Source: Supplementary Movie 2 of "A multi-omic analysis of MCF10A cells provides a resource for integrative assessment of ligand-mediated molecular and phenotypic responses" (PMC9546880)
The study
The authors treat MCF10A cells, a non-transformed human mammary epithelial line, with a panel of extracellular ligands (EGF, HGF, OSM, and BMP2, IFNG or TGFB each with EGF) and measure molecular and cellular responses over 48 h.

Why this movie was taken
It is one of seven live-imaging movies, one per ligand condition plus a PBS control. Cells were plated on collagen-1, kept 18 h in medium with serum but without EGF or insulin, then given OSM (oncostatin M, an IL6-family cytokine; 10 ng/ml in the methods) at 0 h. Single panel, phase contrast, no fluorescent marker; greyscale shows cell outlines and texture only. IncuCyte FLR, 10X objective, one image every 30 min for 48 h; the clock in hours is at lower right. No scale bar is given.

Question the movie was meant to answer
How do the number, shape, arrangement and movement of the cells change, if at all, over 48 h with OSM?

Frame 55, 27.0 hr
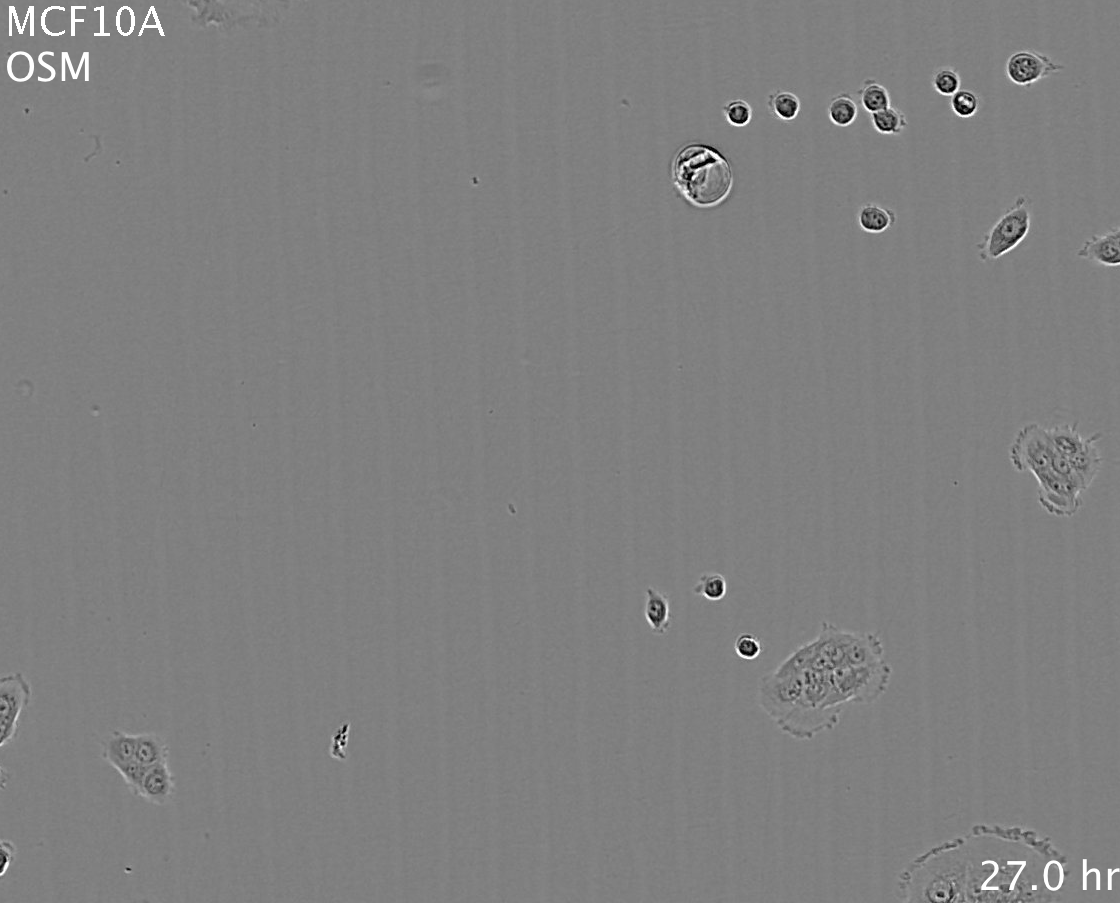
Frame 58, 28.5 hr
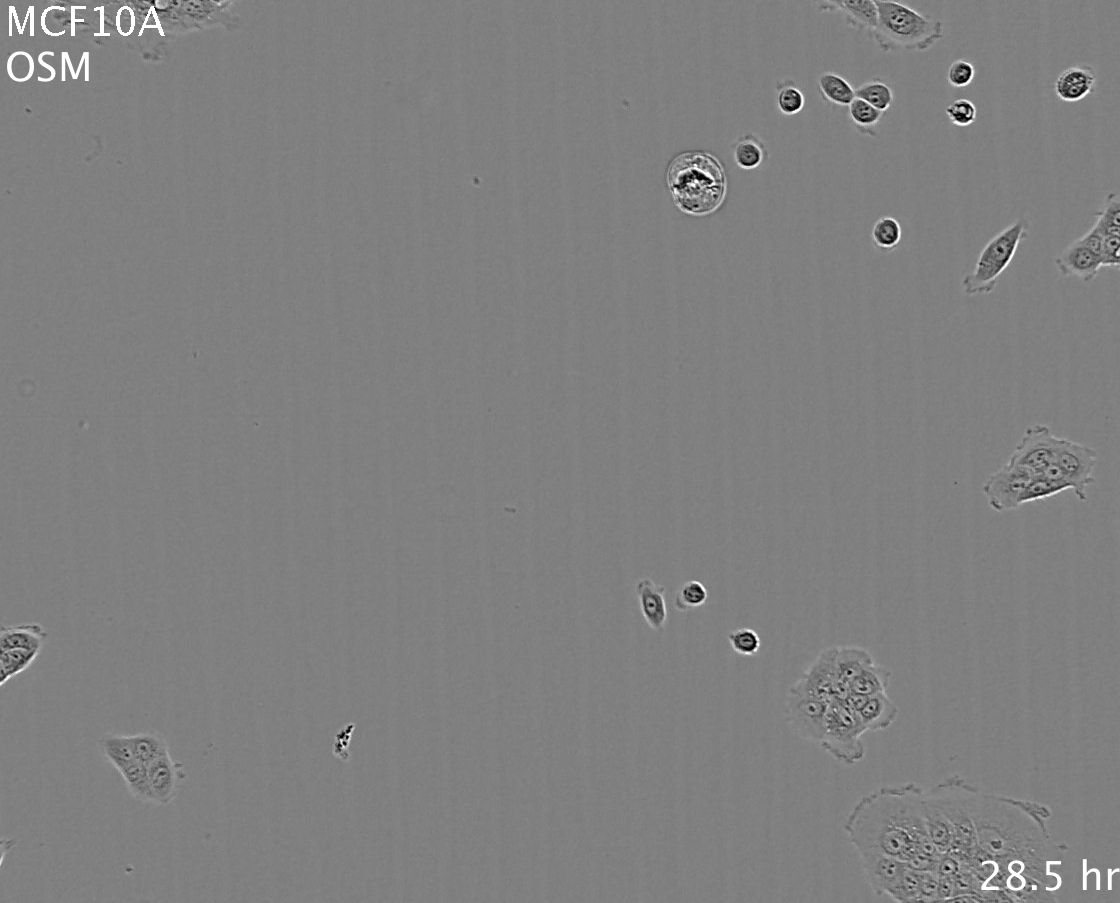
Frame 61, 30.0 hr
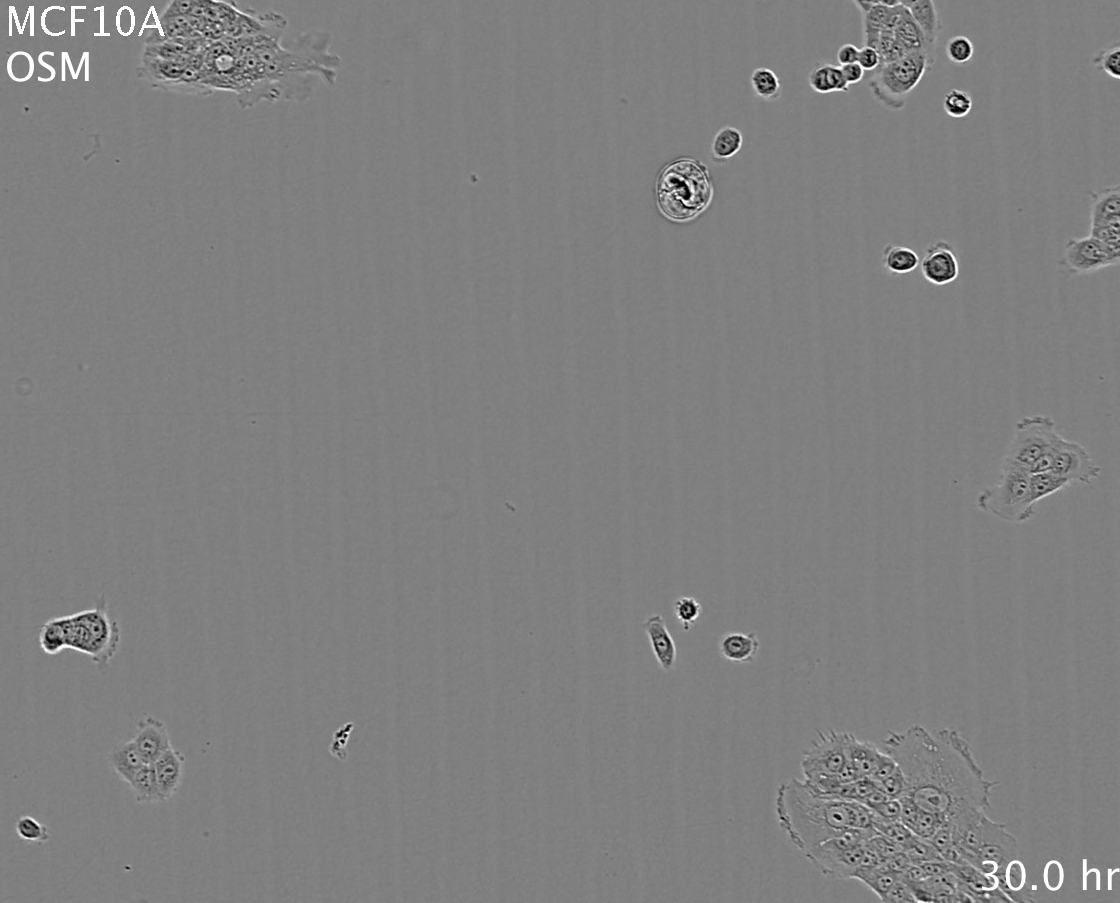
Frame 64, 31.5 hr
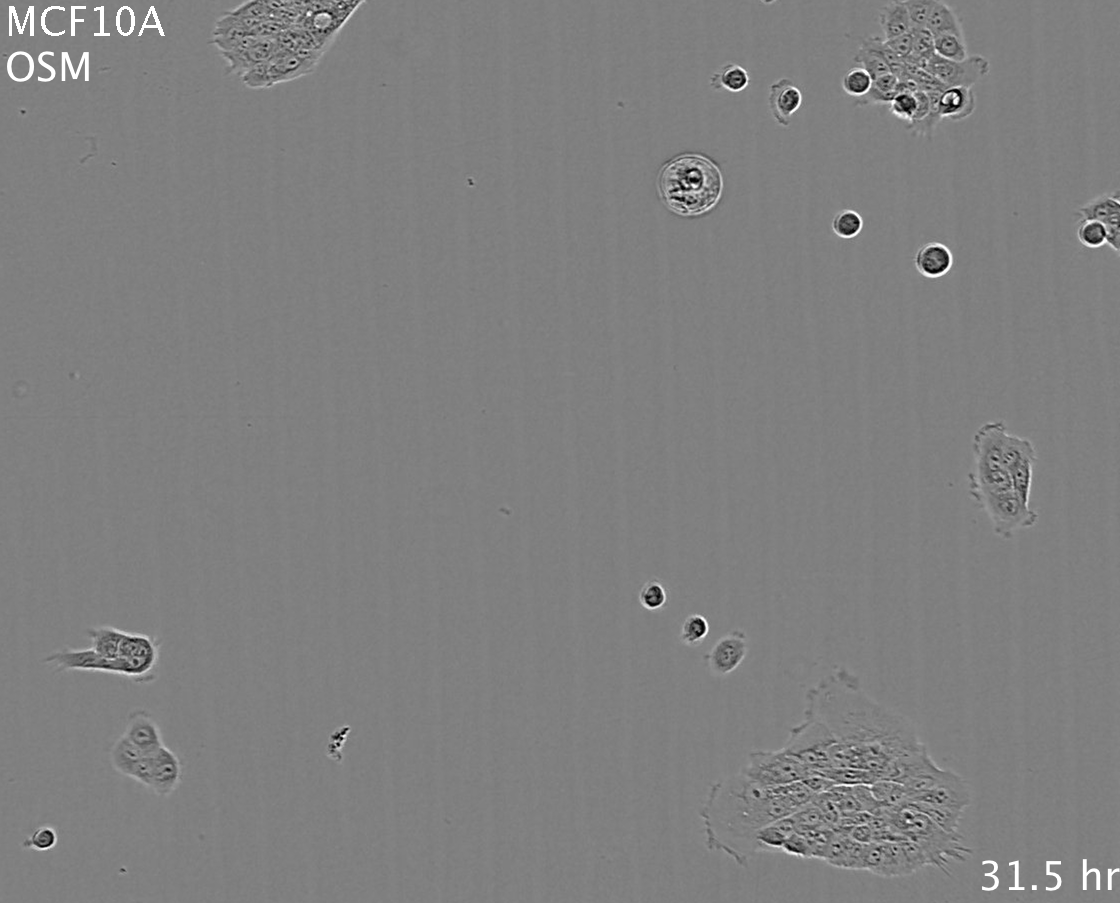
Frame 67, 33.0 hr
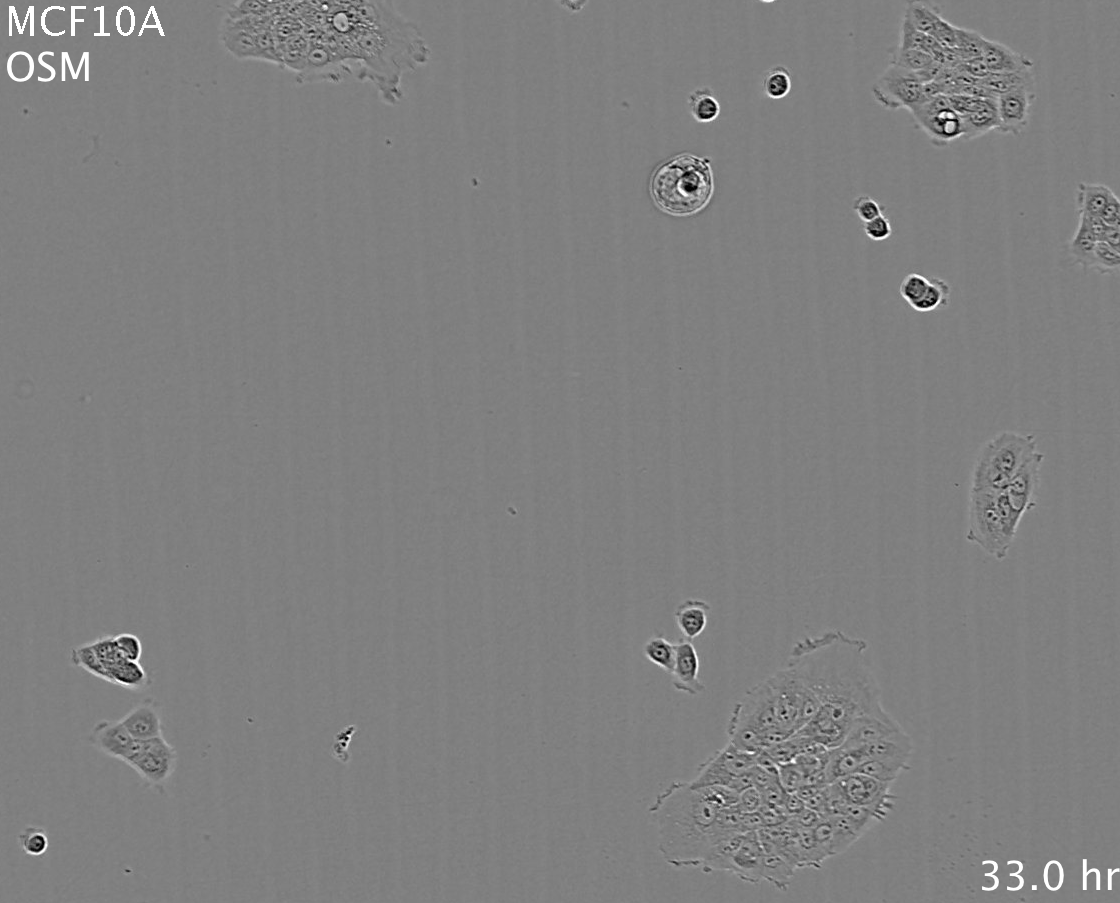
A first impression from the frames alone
Long-rounded, nearly stationary singles still complete the cell cycle. Seen: the topmost single appears small and round in the sampled frames from about 27 h, barely moves from 34 h, and is two bodies after dividing by 47 h. The small single that divides by 32.5 h was also mostly compact from about 21 h. Established: spreading and integrin adhesion normally favour G1-S passage in non-transformed adherent cells. Inference: OSM-JAK-STAT3 signalling may partly uncouple cycling from spreading, or these cells may have committed to S phase before rounding. Small round singles with PBS stay put, so the question is whether only OSM lets them divide.

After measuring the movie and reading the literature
A breast cell divided without flattening out first
In oncostatin M, one isolated breast epithelial cell stayed about as small as a dividing cell from its birth to its own division some 15 hours later, and a second did so for its last 17 hours, but nothing here shows that oncostatin M is the cause.

Non-transformed epithelial cells are usually thought to need spreading on matrix to pass from G1 to S. The first reader saw isolated round MCF10A cells divide under oncostatin M and asked whether OSM frees the cycle from shape.

What is missing comes first. There is no S-phase marker, no MAPK or STAT3 readout, and no matched count of compact singles across ligands. PBS could only be judged by eye. The cause is untested.

The observation stands for two cells. The small single is born at 17.0 h (frame 35). I followed it at every 30-min frame until it became a sphere at 32.0 h and two bodies at 32.5 h. Its area was 582-825 px, median 738, against 783 px for its own mitotic sphere, while a spreading neighbour reached 1,780 px. Two frames in which it touches that neighbour were judged by eye. This is the only full birth-to-division record. The topmost single stayed at 614-869 px from 29.5 to 46.5 h and was two equal bodies at 47 h with nothing near enough to collide. Its birth was not traced, and it was nearly stationary only from about 37 h; the small single crawled throughout.

Several measurements go against a strong reading. Both daughters of the small single stayed compact and had not divided about 15.5 h after birth, when the movie ends, so 1 of 3 cells traced compact from birth divided. In the second OSM movie two singles divided after 7-8 h compact, but they had been elongated earlier.

OSM specificity cannot be decided. One HGF single divided after about 13.5 h loosely compact, mostly 860-1,120 px against 883 px when mitotic, but with peaks of 1,226-1,369 px, so it is an imperfect match. PBS cells of all shapes hardly divide, with almost no EdU in Fig. 2d. Ruxolitinib blocks OSM growth as a whole (Fig. 7d).

The likeliest account, by inference, is that a cell already cycling and supplied with a mitogen can complete a cycle with little spreading. PMC3535415 reports this in drug-rounded cycling cells, provided MAPK stays active. What is left as new is one undrugged MCF10A cell in OSM. I found no mention in the source passages read; Fig. 7a appears to show this field with the singles unmarked. The deciding test is spread area over full cycles with a CDK2 or EdU readout in matched OSM, HGF and EGF, with MEK or JAK inhibition after birth.

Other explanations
1) OSM-JAK-STAT3 specifically uncouples cycling from spreading: about 17%. For: the only full compact cycle is under OSM; ruxolitinib removes OSM growth (Fig. 7d) and Movie 9 looks spread. Against: a loosely compact HGF single divides; PBS cells of every shape hardly divide, and ruxolitinib blocks growth as a whole, so neither isolates shape. No matched count was made.
2) Commitment before rounding: for the small single it would have to be inherited from its mother, since it was compact from birth; it remains open for the topmost cell and for the Movie 8 cells, which were elongated earlier. About 13%.
3) Collision, fragmentation or death: about 3%. Bodies are equal, follow a smooth sphere, with nothing near; the small single's daughters persist 15 h. The topmost pair is seen for only 1.5 h.
4) Flattening between frames: under 2%; every 30-min frame was examined.

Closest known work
PMC3535415 (opened, passages): Margadant et al., 'MAPK uncouples cell cycle progression from cell spreading and cytoskeletal organization in cycling cells'. Same: cells that come from mitosis pass S, G2 and M while rounded. Differs: N2A, CHO and mouse GE-beta1 cells, actin drugs, molecular readouts. Left as new: one undrugged MCF10A cell in OSM doing this spontaneously over a whole cycle.
PMC4669778 (not opened, abstract opening only): anchorage loss in a human mammary epithelial line causes mainly non-apoptotic death; here the cells are attached and divide.
PMC6242831 (not opened, abstract opening only): TFF3 stimulates STAT3 and anchorage-independent growth in lines including MCF10A; a lead for STAT3 only.
PMC9546880 (source, opened).

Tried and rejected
Backward tracking of the topmost cell before frame 60 jumped onto the large vacuolated cell and was discarded. The HGF track jumped to a static round object before about frame 23; only about frames 25-52 were used. That static HGF object stayed at 656-808 px without dividing in frames 1-21. A second HGF single dividing near frame 63 left a sheet about 7 h earlier, at 1,091-1,371 px, and is not counted. Left-field singles could not be tracked. The third Movie 8 track failed. PBS segmentation failed, the whole image being foreground. No micrometre calibration was attempted.

